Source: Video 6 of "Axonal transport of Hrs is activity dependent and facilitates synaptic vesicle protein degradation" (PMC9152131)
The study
The authors image fluorescently tagged endosomal proteins in axons of cultured rat hippocampal neurons (from E18 embryos, imaged at about 2 weeks in vitro), with and without drugs that raise neuronal firing. Hrs is the first component of the ESCRT pathway, which sorts membrane proteins for degradation.

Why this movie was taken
To view Hrs and the early endosome marker Rab5 together in the same axons. Dissociated neurons were co-transfected with RFP-Hrs (red) and EGFP-Rab5 (green); overlap of the two colours looks yellow. The neurons had been treated for 2 h with bicuculline (a GABA receptor antagonist) and 4-aminopyridine (a potassium channel blocker), "Bic/4AP". A separate movie shows the control condition. Single merged panel, time-lapse epifluorescence, 40x objective, one frame every 5 s, 50 frames; the printed clock runs from 0 to 245 s. There is no scale bar in the movie, and the direction of the cell body is not stated.

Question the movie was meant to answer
How do Hrs and Rab5 puncta behave in axons after this treatment, and to what extent are the two markers on the same puncta?

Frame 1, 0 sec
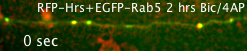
This axon of a cultured hippocampal neuron carries early endosomes, the stations that receive membrane retrieved from the surface and from synaptic vesicle recycling. Rab5, a small GTPase, sits on these endosomes in its GTP-bound form and recruits effectors, including the kinase Vps34, which makes PI3P. Hrs binds PI3P through its FYVE domain, captures ubiquitinated cargo and recruits ESCRT-I, starting the sorting of membrane proteins toward degradation. Early endosomes can also be carried along microtubules by kinesins and dynein.

Bicuculline removes GABA-A inhibition and 4-aminopyridine prolongs action potentials, so two hours of treatment should have raised firing and vesicle cycling. The movie asks whether Hrs and Rab5 share carriers in such axons, and whether those carriers move.

At the start, the axon holds about six discrete puncta, widely spaced, above a faint continuous signal that is probably cytosolic protein. Their composition is graded: two carry strong Hrs and Rab5 together, one of them relatively rich in Hrs, while four are dominated by Rab5. Of those four, the one paired with a dual-marker endosome and a smaller one beyond the Hrs-rich carrier still carry Hrs above the axonal background; a dim, elongated one mid-axon and the outermost one have none that clearly exceeds it. Rab5 endosomes thus appear to differ in how much Hrs they hold, though overexpression, and saturation of the brightest puncta, affect that balance. The larger Hrs-channel bodies off the axon are probably other cells or debris. Motility cannot be judged yet.

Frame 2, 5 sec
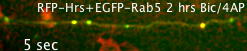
One endosome carrying both markers is being transported. The Hrs-rich punctum has moved about its own width along the axon in 5 s, toward the Rab5 punctum beyond it, while its other bright neighbours held position, so this is not stage drift. Hrs and Rab5 signals travelled together, which supports both proteins sitting on one carrier rather than on two that happen to overlap. A microtubule motor is the likely driver, but a single step cannot exclude local jostling, and without knowing where the cell body lies it cannot be assigned to kinesin or dynein.

The Rab5-dominated structure mid-axon has shortened from a streak to a compact spot, with its centre slightly displaced the opposite way. It may have been moving during the earlier exposure, or a tubular endosome may have rounded up or turned.

The adjacent pair, one with strong Hrs and one mostly Rab5, stayed put, perhaps tethered or paused.

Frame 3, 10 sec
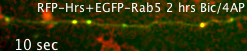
The Rab5-dominated endosome mid-axon is now the mobile one. It has advanced about its own width toward the stationary pair, in the same direction as its slight displacement in the previous interval. Two successive steps the same way, while its neighbours barely move, make microtubule transport more likely than simple rounding or turning of a tubule. It is dimmer and slightly stretched again, as expected if it moved during the exposure, though a change in shape or focus could look similar. It carries little detectable Hrs, so strong Hrs recruitment does not seem to be required for a Rab5 endosome to move.

The Hrs-rich carrier has stopped without losing either marker. Its earlier shift was therefore a short run followed by a pause, or just local jostling, and the word "transported" was too firm. Pauses like this are common for axonal endosomes in other work, where opposing motors and tethering interrupt their runs.

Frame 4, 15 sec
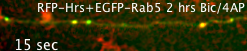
A focus change hides part of the axon's endosomes in this frame, so the changes in Rab5 brightness say little about membrane traffic. The Rab5-dominated endosome mid-axon has faded almost into the axonal background at its last position, with no new punctum nearby. At the same moment Rab5 on the parked Hrs-rich carrier dims and spreads, while the outermost endosome, at the opposite end of the axon, turns brighter and more compact. One end blurring as the other sharpens fits an axon tilted through the focal plane. Loss of Rab5 after GTP hydrolysis, or a burst of Rab5 recruitment at the outermost endosome, is not needed to explain it.

The mid-axon endosome therefore most likely paused where it was and left focus. Its steps up to 10 s still stand as movement, because the Hrs-rich carrier's Rab5 was sharply focused in that frame.

The Hrs-rich carrier stays in place and keeps both markers. The pair also remains fixed with its different Hrs-to-Rab5 balance intact, which suggests tethering or pausing.

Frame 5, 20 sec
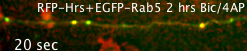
The axon's endosomes are paused over this interval: none of the six makes a clear run, and each Rab5 punctum keeps its place. The Hrs signal of the Hrs-rich carrier is compact again at the same site, so its slight stretching at 15 s was not the start of a run or a tubule being pulled out. Its Rab5 is still a little spread, as expected while that end of the axon remains partly out of focus. Both markers remain together on it, as they do on the Hrs-positive member of the stationary pair, whose neighbour is still mostly Rab5.

Mid-axon, a faint Rab5 spot persists where the mobile endosome dimmed. It has recovered slightly without moving, so the endosome has probably paused slightly out of focus, and it did not run off along the axon.

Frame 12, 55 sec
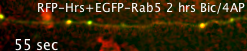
The Hrs-positive member of the pair has moved independently of its neighbour. Between 30 and 40 s it shifted about one and a half times its own width away, then largely paused and slipped back slightly by 55 s. Hrs and Rab5 travelled together, better evidence for a shared carrier than the brief shift at 5 s. The mostly-Rab5 partner barely moved, so the two were separate organelles rather than one tethered unit. A short microtubule-driven run interrupted by detachment or opposing motors is probable.

The outermost Rab5 endosome moved the same way between 25 and 35 s and now sits at the field edge with more Hrs signal. Hrs may have been recruited, but an Hrs-positive structure already lay there, so overlap or fusion is possible. A small, faint Rab5 spot also appeared along the axon beside the large Hrs-channel body at 25 s, on the side of that body facing the field edge compared with a similar spot seen during the first 10 s. It is probably the same small endosome travelling the same way, though it was too faint to follow at 20 s.

Because the Hrs-rich carrier and the pair's Rab5-dominated partner kept their places, stage drift is excluded. The faint mid-axon Rab5 spot brightened and dimmed without travelling, in step with the blurring of Rab5 on the parked Hrs-rich carrier, so it is a stalled endosome going in and out of focus.

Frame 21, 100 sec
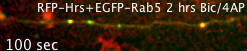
The axon's Rab5 endosomes are mostly making small displacements, and one has briefly put out a second Rab5 body. The mostly-Rab5 member of the pair stretched toward mid-axon at 70 s; a fainter companion, carrying some Hrs as well, then stood out on that side by 75 s, was clearly separate at 80 to 90 s, and merged back into one elongated spot by 95 s. Nothing was seen arriving from mid-axon, so the companion came out of the partner's own spot. A tubule extended and withdrawn, or a small endosome that left and returned, would both look like this; a second endosome already hidden beside it is also possible.

The Rab5-dominated endosome mid-axon crept nearly its own width toward the pair, mainly between 85 and 95 s, still with little visible Hrs. It is therefore not simply stalled. A brief motor-driven step is plausible, as is loose tethering.

The Hrs-positive member of the pair shifted toward its partner by 70 s, rested, then slipped partway back by 100 s, its two markers together throughout. The Hrs-rich carrier stayed put. Its Rab5 neighbour stretched at 70 s and appeared as two faint spots at 75 and 90 s, another possible tubule or division. Rab5 brightness and marker balance waver every 15 to 20 s along the whole axon, a focus effect, so the outermost endosome's apparent Hrs gain at 55 s is not good evidence of recruitment.

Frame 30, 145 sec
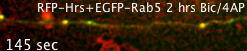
The Rab5-dominated endosome mid-axon has divided in two, and both parts have run toward the pair. It was a single round spot at 105 s, two touching spots at 115 s and two separate ones by 120 s. From then each advanced about its own width every 5 s in the same direction, one ahead of the other, with little Hrs on either. Several successive steps while the mostly-Rab5 member of the pair and the Hrs-rich carrier stayed nearly still favour microtubule transport and weaken my loose-tethering alternative. Fission of one endosome is probable; two endosomes that had lain too close to resolve would look the same.

The leading part reached the mostly-Rab5 member of the pair at 140 s and lies against it at 145 s as a short tail on its mid-axon side, so docking is probable but fusion is not shown. The trailing part stopped about two of its own widths short of that tail.

The Hrs-positive member of the pair moved nearly one width away from its partner in a single step between 100 and 105 s, then largely paused. Rab5 lay slightly ahead of Hrs at 100 s, as that step began. The Hrs-rich carrier did not move. The longest run was made by endosomes with little Hrs, but the Hrs-positive step was about as fast, so strong Hrs does not by itself hold an endosome still.

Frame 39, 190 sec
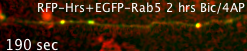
The mostly-Rab5 member of the pair is acting as a meeting point for Rab5 membrane. The trailing part of the divided endosome waited nearby until 160 s, then moved in and merged with its outline by 170 to 175 s. From 175 s the site holds two bright abutting lobes that persist to 190 s, so the arrivals stayed docked but had not visibly fused into one body. Over 150 to 160 s a small, faint Rab5 spot without detectable Hrs moved away from the other side of this site, by about its own width or less every 5 s, then parked beside the Hrs-positive member of the pair. It may have budded from the station, but it could also be a passing endosome.

The Hrs-rich carrier, parked until about 165 s, moved slightly more than its own width toward the pair by 185 s, so the earlier contrast between a mobile Rab5 endosome and parked Hrs endosomes was too sharp. Hrs and Rab5 moved together, with Rab5 clearly ahead during the run and less so at rest. At 0 s, when this carrier was about to move the opposite way, Rab5 lay ahead in that direction instead. A lead that reverses with travel fits sequential exposure, Hrs first, better than fixed membrane domains.

The Hrs-positive member of the pair moved almost one width the same way by 165 s, then held still. The axon's bend stayed fixed, which excludes drift. Short motor-driven steps with frequent pauses are probable.

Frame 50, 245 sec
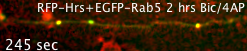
The Hrs-positive member of the pair makes a directed run at the end of the movie. Up to 230 s it had only edged back toward its partner; then it moved away in three successive steps, covering slightly more than its own width by 245 s. Hrs and Rab5 travelled together, so a shared carrier driven briefly by a microtubule motor is probable. Rab5 leads most clearly at 240 s, during the run. The same endosome showed Rab5 ahead of Hrs in the opposite direction at 65 s, when it was moving toward its partner, so this lead most likely reflects movement between the two exposures. The small faint Rab5 spot parked beside it did not travel with it and was therefore a separate structure.

The mostly-Rab5 partner kept its two abutting lobes until about 235 s and became one more compact, still slightly elongated body by 240 s. This fits fusion of the docked material, but overlap of two endosomes or tubule retraction would look the same.

The Hrs-rich carrier has paused again. Overall, Rab5 endosomes carry graded amounts of Hrs, and those with strong or little Hrs both move intermittently; this axon alone cannot show what Bic/4AP changed.

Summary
Rab5 marks axonal early endosomes, where Vps34-made PI3P can recruit Hrs to begin sorting membrane proteins for degradation. At 0 s, two of six endosomes carried strong Hrs and Rab5, and four were mostly Rab5, some of them with weaker but detectable Hrs. They moved in short, independent steps with long pauses, as expected if brief motor runs are interrupted by detachment, opposing motors or tethering.

The Hrs-positive member of the pair moved away from its partner in four bouts, at 30–40, 100–105, 155–165 and 230–245 s, with one partial return at 50–70 s, ending about three and a half of its own widths from its start. The mid-axon Rab5 endosome crept at 85–95 s, split in two at about 115 s, and both parts ran toward the mostly-Rab5 member of the pair. One arrived by 140 s; the other waited nearby and joined at 165–175 s. That partner barely moved, but had briefly put out and taken back a second Rab5 body at 70–95 s, and a faint Rab5 spot left its far side at about 150–160 s.

The Hrs-rich carrier shifted one way by 5 s, parked, then moved back at 165–185 s, so its net displacement was small. Both dual-marker endosomes kept Hrs and Rab5 together throughout. Rab5 focus wavers every 15–20 s along the axon, so brief changes in brightness or marker balance are not evidence of recruitment or loss.

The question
The movie answers partly. Hrs and Rab5 share puncta stably: overlap is strong on two of six at 0 s and on the same two at 245 s, with weaker Hrs on the pair's Rab5-rich member and on the small one beyond the Hrs-rich carrier. The outermost endosome's Hrs content is ambiguous because it lies near another Hrs-positive structure. Repeated shared movement supports a common carrier, although epifluorescence cannot exclude closely abutting organelles.

Puncta with and without strong Hrs both moved intermittently. The longest run was by Rab5 endosomes with little Hrs (115–140 s), while the largest net displacement among the two dual-marker endosomes and the pair's Rab5 member was by a dual-marker one. The untreated two-marker movie shows a similar mixture: its brightest dual-marker punctum stayed parked for 245 s, while other puncta made abrupt short moves. One axon per condition with overexpressed proteins cannot give reliable overlap or motility frequencies, or the effect of Bic/4AP. Frames 5 s apart would also miss the fastest Rab5 endosomes; work in hippocampal axons used 2–4 frames per second to follow those above 2 µm/s (PMC6385319).

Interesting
1. Most of the larger displacements, with or without strong Hrs, went the same way along the axon. This could reflect a shared bias toward dynein or kinesin; in other hippocampal axons fast Rab5 movement is biased toward the soma (PMC6385319). Confidence is low: few endosomes moved, the soma is not located, and both dual-marker endosomes went both ways. Locating the soma, tracking many axons and inhibiting dynein would test it.

2. One Rab5 endosome acted as a local meeting point. Two parts of a divided endosome reached it, it showed two lobes from 175 to about 235 s, and it was compact by 240 s, while a fainter Rab5 spot left its other side. Docking, fusion and budding could let a stationary sorting station exchange membrane. The arrivals are fairly secure; fusion and budding are uncertain. EEA1, the usual early-endosome tether, is absent from hippocampal axons (PMC6385319), so another tether would be needed. Photoactivating one endosome and watching for content mixing, with super-resolution and knockdown of Rab5 effectors that are present in axons, such as Rabenosyn-5 or Rabankyrin-5, would test it.

3. Rab5 sometimes led Hrs on moving dual-marker endosomes, and it led in whichever direction they travelled: one way at 40, 100 and 240 s and the other at 65 s on one endosome, with the same reversal on the Hrs-rich carrier. The lead nearly vanished at rest, apart from a small constant offset on the Hrs-rich carrier, and was also seen during a jump in the untreated movie. This fits channels exposed one after the other, Hrs first, by roughly 1–2.5 s if speed was steady, so it is poor evidence for separate membrane domains. Simultaneous two-channel imaging with multicolour beads, or a swapped exposure order, would settle it.

